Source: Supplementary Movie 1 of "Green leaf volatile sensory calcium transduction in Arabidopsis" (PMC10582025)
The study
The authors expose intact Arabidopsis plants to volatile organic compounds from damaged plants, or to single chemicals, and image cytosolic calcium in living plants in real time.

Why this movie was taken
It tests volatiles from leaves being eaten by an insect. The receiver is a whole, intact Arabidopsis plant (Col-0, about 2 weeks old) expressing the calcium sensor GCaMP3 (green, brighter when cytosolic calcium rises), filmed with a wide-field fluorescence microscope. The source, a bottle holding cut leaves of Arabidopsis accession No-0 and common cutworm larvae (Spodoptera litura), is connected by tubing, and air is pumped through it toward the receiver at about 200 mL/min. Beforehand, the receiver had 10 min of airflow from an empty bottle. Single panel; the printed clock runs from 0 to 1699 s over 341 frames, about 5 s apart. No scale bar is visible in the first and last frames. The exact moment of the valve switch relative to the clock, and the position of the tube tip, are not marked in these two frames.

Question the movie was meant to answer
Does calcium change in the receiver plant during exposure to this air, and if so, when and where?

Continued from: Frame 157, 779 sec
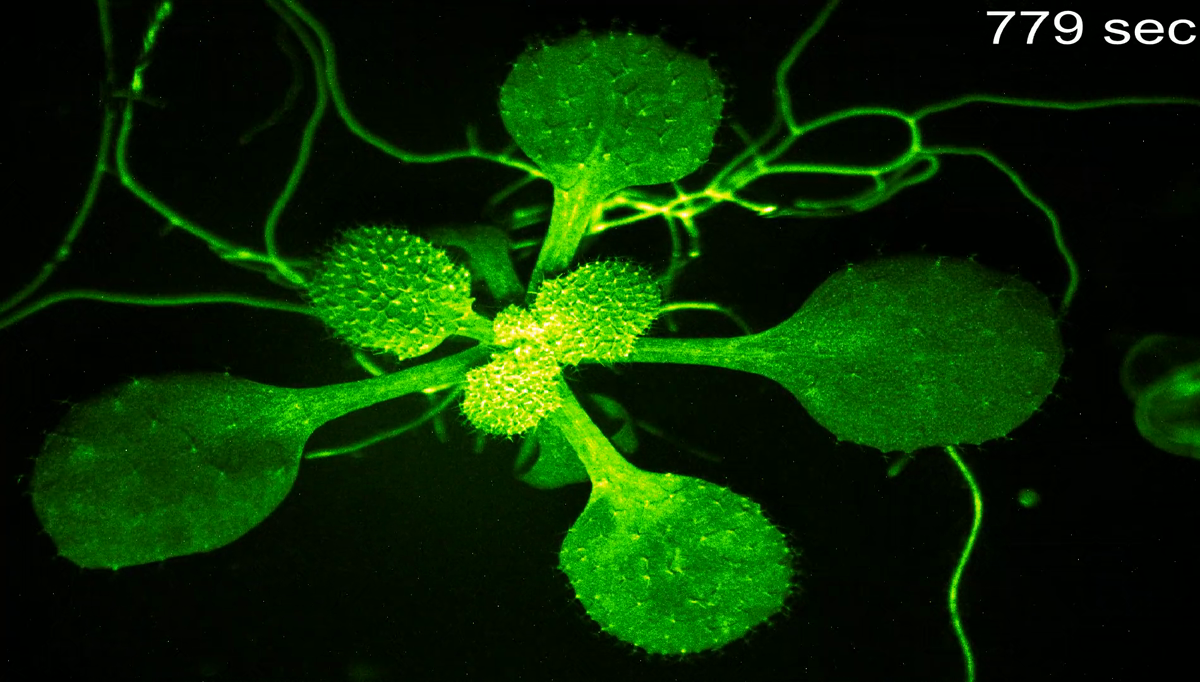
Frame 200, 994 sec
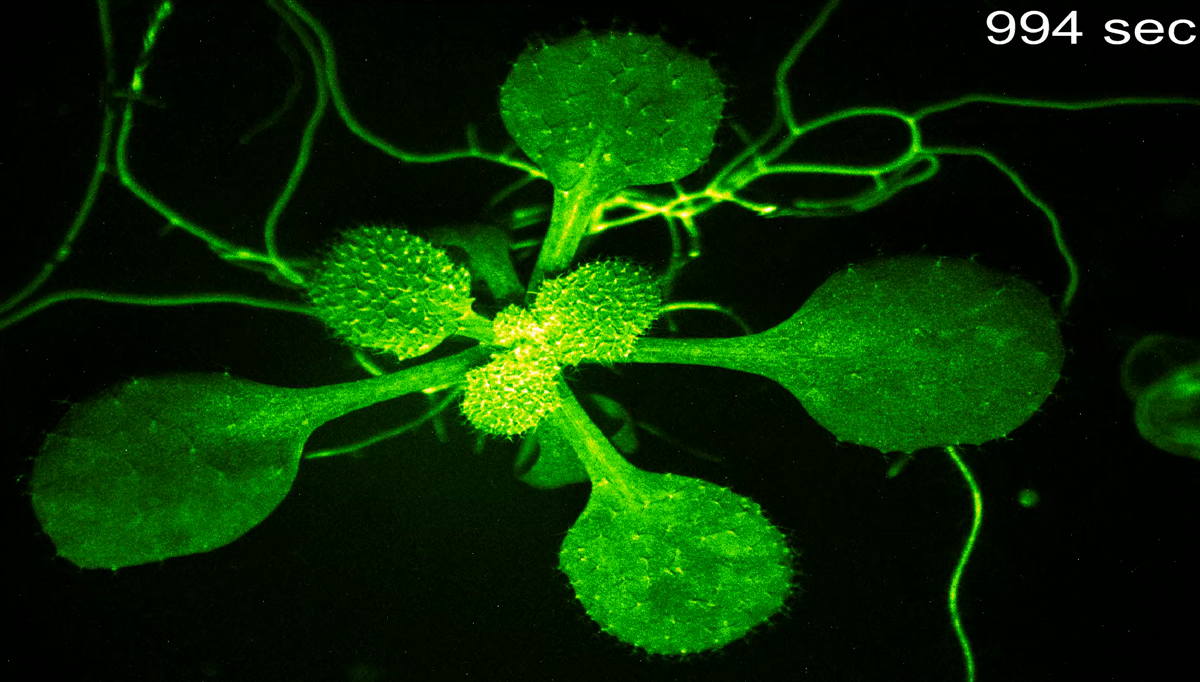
The surge now reaches the blades of the two most expanded leaves, whose signal had so far climbed slowly, while the first-responding leaf begins to recover at its base. In one of the oldest leaves, GCaMP3 brightens at the blade end of the petiole, the junction and a fine mottle over the basal half by about 849-889 s, while the part of its petiole nearest the apex, which rose early, fades. A few small patches also appear toward its blade tip. The opposite leaf brightens at least as much relative to its low, mainly at its blade base. Both fit a late peak in the oldest blades rather than a late start.

In the first-responding leaf, the petiole and junction fade progressively while the blade beyond stays bright and mottled. The cells that rose first are falling first, as expected if pumps and exchangers overtake calcium entry locally; uniform bleaching would not dim the base while the older leaves brighten. A paler strand persists along the petiole, perhaps vein-associated cells recovering more slowly, or simply denser cytoplasm.

The repeated base-first order over minutes fits age-graded sensitivity or slow spread, although the scattered patches near the tip show that cells there can respond before the tissue between. It still does not prove volatiles as the cause.

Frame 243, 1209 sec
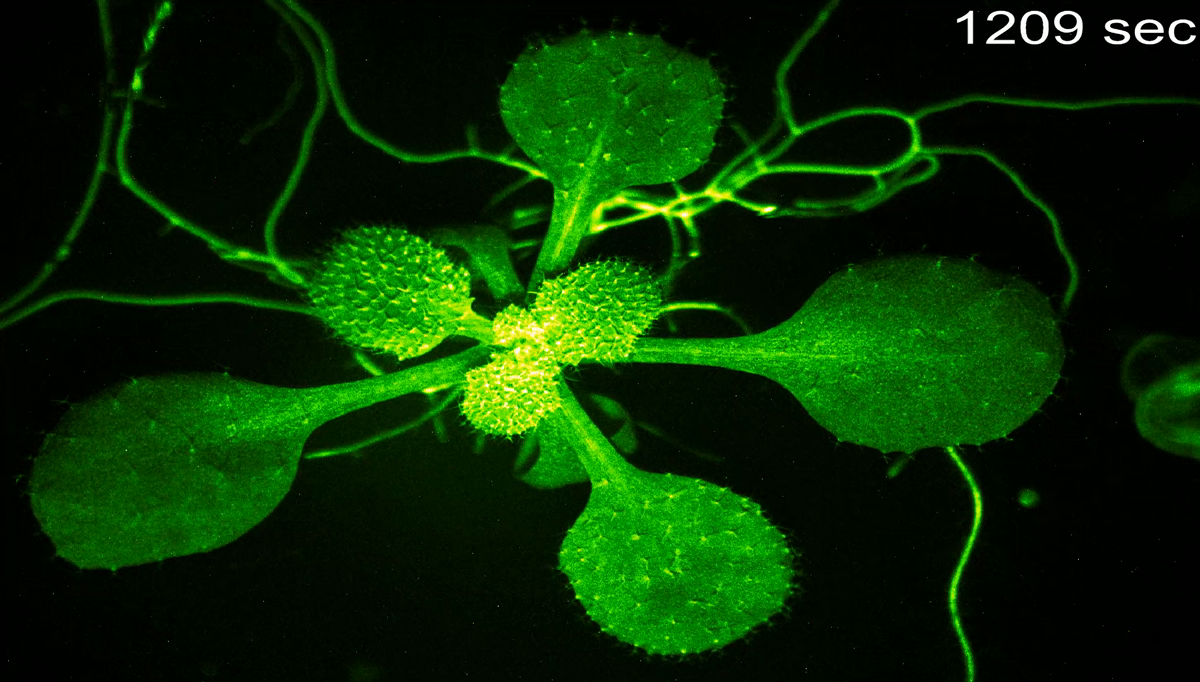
The rosette is probably past its peak, with calcium removal overtaking entry in most mature leaves while one of the oldest is still changing. In the first-responding leaf, GCaMP3 keeps fading at the petiole and blade base, and the loss now reaches the whole blade; the middle and outer blade keep more of their own rise, so recovery follows the same base-first order. The second-responding leaf's petiole and junction also dim, leaving a paler central strand. The next older leaf near the apex no longer fades and gains very slightly near its petiole. The tissue around the apex stays highest.

In one of the oldest leaves, the blade end of the petiole and the junction strengthen, and a thin line along the midrib sharpens from about 1064-1139 s and extends into the blade by 1209 s, as the tip patches fade. Near the junction the line brightens by about a third while the tissue beside it stays almost level, so it is not merely unmasked by surrounding decline. Vein-associated cells are probably raising calcium late. The line emerges over more than a minute, unlike known fast wound waves. Fading elsewhere need not mean the volatiles have gone: cells may desensitise, and some bleaching is possible.

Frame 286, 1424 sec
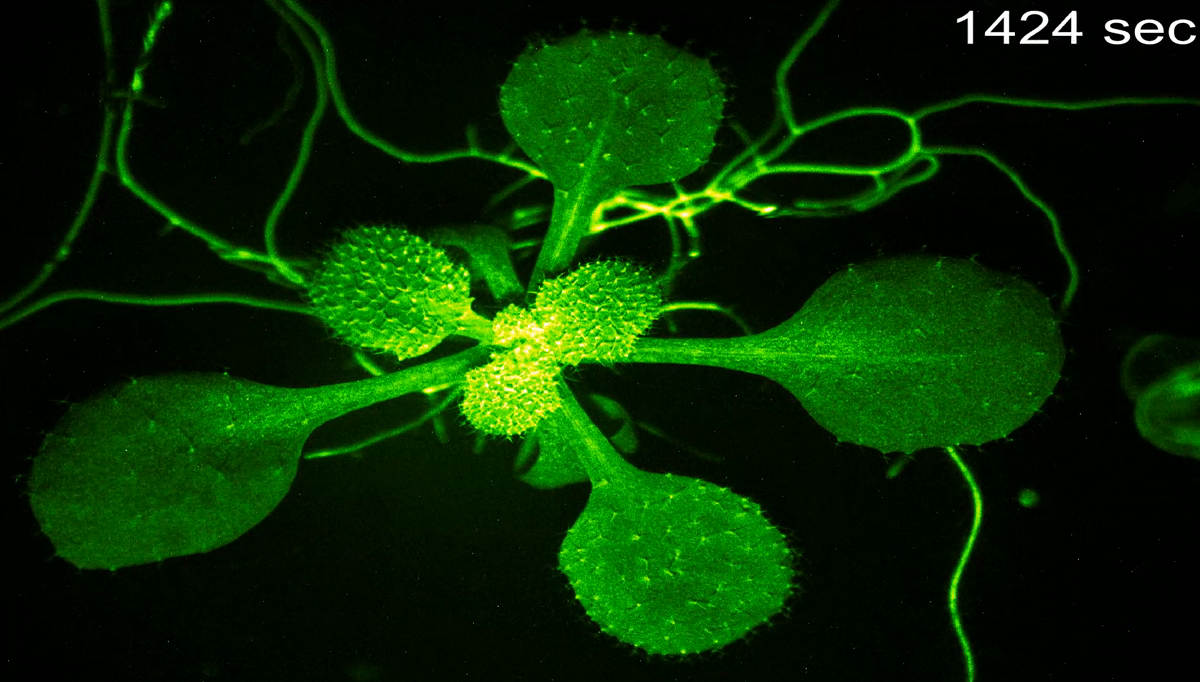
The rosette is mostly in slow recovery, with calcium removal probably still outpacing entry. The petioles and inner blades of the earlier-responding leaves dim further, most of all the second leaf's petiole, which loses about a quarter of its signal. One of the oldest leaves, the one without a sharp midrib line, now fades at its blade base too, so its rise was transient like the others. The apical tissue stays highest. The next older leaf by the apex is an exception: its margins barely change, and the tissue along its basal midrib brightens slightly.

The opposite oldest leaf lags. Its junction peaks at about 1220 s and then eases. Its midrib line peaks at about 1210-1290 s near the junction and by about 1350 s further into the blade, where it is clearest by 1424 s. The outward shift makes a late response in vein-associated cells more likely, although fading neighbours now also help reveal the line.

A small spot near the basal margin of the first-responding leaf brightens around 1280-1319 s and is gone by 1354 s without spreading. It is probably a brief local calcium rise, suggesting some cells can still respond. The gradual, leaf-specific decline fits adaptation or weaker stimulation; bleaching may contribute, and these frames cannot separate them.

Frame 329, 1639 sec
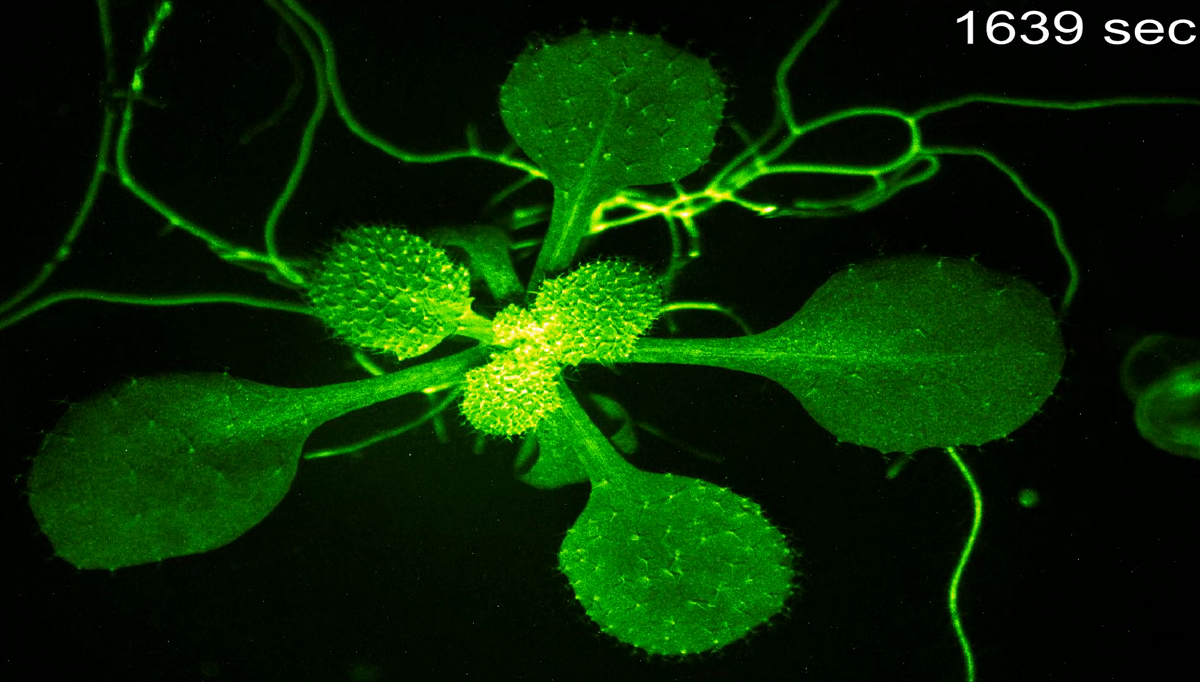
The rosette is still recovering slowly, and all the expanded leaves now decline together. The oldest leaf with the bright midrib line, whose junction had already begun to ease, loses about a tenth of its signal at the junction and basal blade, so calcium removal is probably overtaking entry there too. The second-responding leaf's petiole falls a little faster, and the first-responding leaf and the other oldest leaf fade at their petioles or blade bases. The midrib line stays visible into mid-blade but does not lengthen. It fades less than the tissue beside it, which fits vein-associated cells recovering late, although dense cytoplasm around the vein also contributes, since a fainter line was there at the start.

Only the next older leaf by the apex goes the other way: tissue along its basal midrib keeps brightening slightly while its margins and tip ease. This may be a weak, late calcium rise near the vein. The apical tissue stays highest. No new patch or front appears elsewhere, so no general second round of calcium entry is evident, even if volatiles are still arriving. Desensitisation or a weakening source could explain this, and slow bleaching may add to the fading. The staggered rise and fall across leaves fits a response to the air, but without a control or valve time it cannot prove one.

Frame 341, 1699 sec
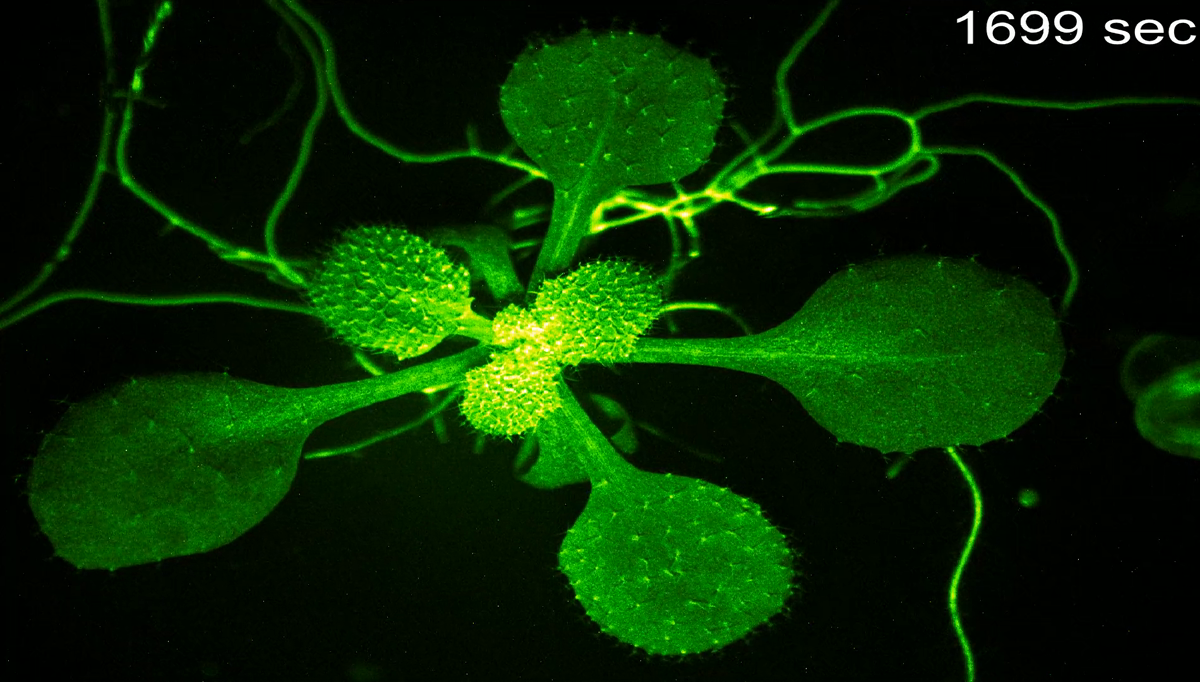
The rosette barely changes over this last minute, so calcium entry and removal are probably now close to balance in most leaves. At most, the oldest leaf that peaked last loses a little more GCaMP3 signal in its petiole and at its blade junction, while its midrib line persists without lengthening. The line stood out faintly at the start and stands out more now, so slow recovery of vein-associated cells probably adds to dense cytoplasm around the vein. The apical tissue stays highest, the basal midrib of the next older leaf keeps its slight late gain, and no new patch or front appears.

The movie therefore ends with the expanded blades still about twice as bright as at their low, and without a general second rise. It shows two layers of response: a smooth brightening of the whole shoot from about a minute, and stronger local surges that peak in young leaf bases within minutes, then in petioles, and last in the oldest blades at about 17-20 min. In the mature leaves the petiole or blade base tends to rise and fall first. That order fits age-graded sensitivity to arriving volatiles, or slow spread through tissue. Attributing it to the chewed-leaf air still needs the switch time and a clean-air or undamaged-leaf control.

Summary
Plant cells keep cytosolic calcium low with pumps and exchangers. Channel opening raises it, and GCaMP3 reports the rise. Chewed leaves release green leaf volatiles, which could reach receiver cells through stomata or cuticle. Here the shoot and one root first dimmed, until about 25-45 s, so the earliest baseline is doubtful. From about a minute the whole shoot brightened: expanded blades stood about 40-60% above their low by 205 s and about twice it by 500-700 s. Stronger surges were laid on top. The bases of the youngest leaves led, and by 205 s the next older leaf had paired patches flanking its midrib, which later merged. Petioles sped up from about 270-284 s, including one of an oldest leaf, and two petioles reached three to four times their low or more. The first-responding blade followed from about 519-544 s, first at the base and then in scattered patches that filled in by 779 s. The oldest blades peaked last, at about 1060-1220 s. Recovery was staggered and often base first, with calcium removal probably overtaking entry. A midrib line brightened late in one oldest leaf, and the basal midrib of the next older leaf gained slightly to the end. By 1699 s blades were still about twice their low, so recovery was incomplete.

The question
The movie answers this partly. GCaMP3 signal clearly rises in every leaf, with different sizes and peak times: the young leaf bases are lit at 134 s, a mature petiole and its blade base at 624 s, and an oldest leaf's basal half and midrib at 1209 s, while the first-responding petiole has already faded. Most roots stay steady, but one beside an expanded leaf more than doubles from its low and another has a spot that peaks at about 90-110 s. Uniform lamp drift or bleaching cannot explain this, so calcium is the likely cause. The paper's recording with chewed tomato leaves shows the same early dimming and shoot-wide rise at nearly the same clock times, so this phase is either tied to a fixed valve time or to the start of recording; blue light can itself raise cytosolic calcium (PMC4915525). In its recording of one leaf exposed alone to Z-3-hexenal, the shielded leaves stay within a few per cent while the exposed leaf brightens several-fold, so imaging need not brighten leaves, at least in that set-up. Delay after exposure cannot be measured without the valve time, and attribution to chewed-leaf air needs clean-air and undamaged-leaf controls. The tissue resolution does not identify responding cell types.

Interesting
First, all leaves start rising within about a minute of each other, but peaks run from young leaves to petioles to old blades. It could reflect age-graded sensitivity, volatile uptake or slow spread. I am fairly sure of the order, unsure of the cause. The single-leaf recording showed no spread to other leaves, which favours local uptake. Repeating it with this air, with and without a cut petiole, would test that here.

Second, one young leaf kept a sharp boundary between a very bright base and a dimmer tip for minutes. The tip still doubled by about 300 s and then held level, and the contrast faded when the base fell. Cells may differ in response strength, sensor content or coupling. I am confident of the time course, less of the mechanism. Graded volatile doses, a ratiometric sensor and plasmodesmata closure would test it.

Third, the midrib line of one oldest leaf brightened by about a third near the blade base from about 1000 to 1209 s while the tissue beside it barely changed, and it outlasted its surroundings. Vein-associated cells probably respond late and longer, on top of a faint line already present at the start. I am moderately confident. Confocal imaging with vein-specific calcium sensors, plus a calcium-insensitive reference, would show which cells are responsible.

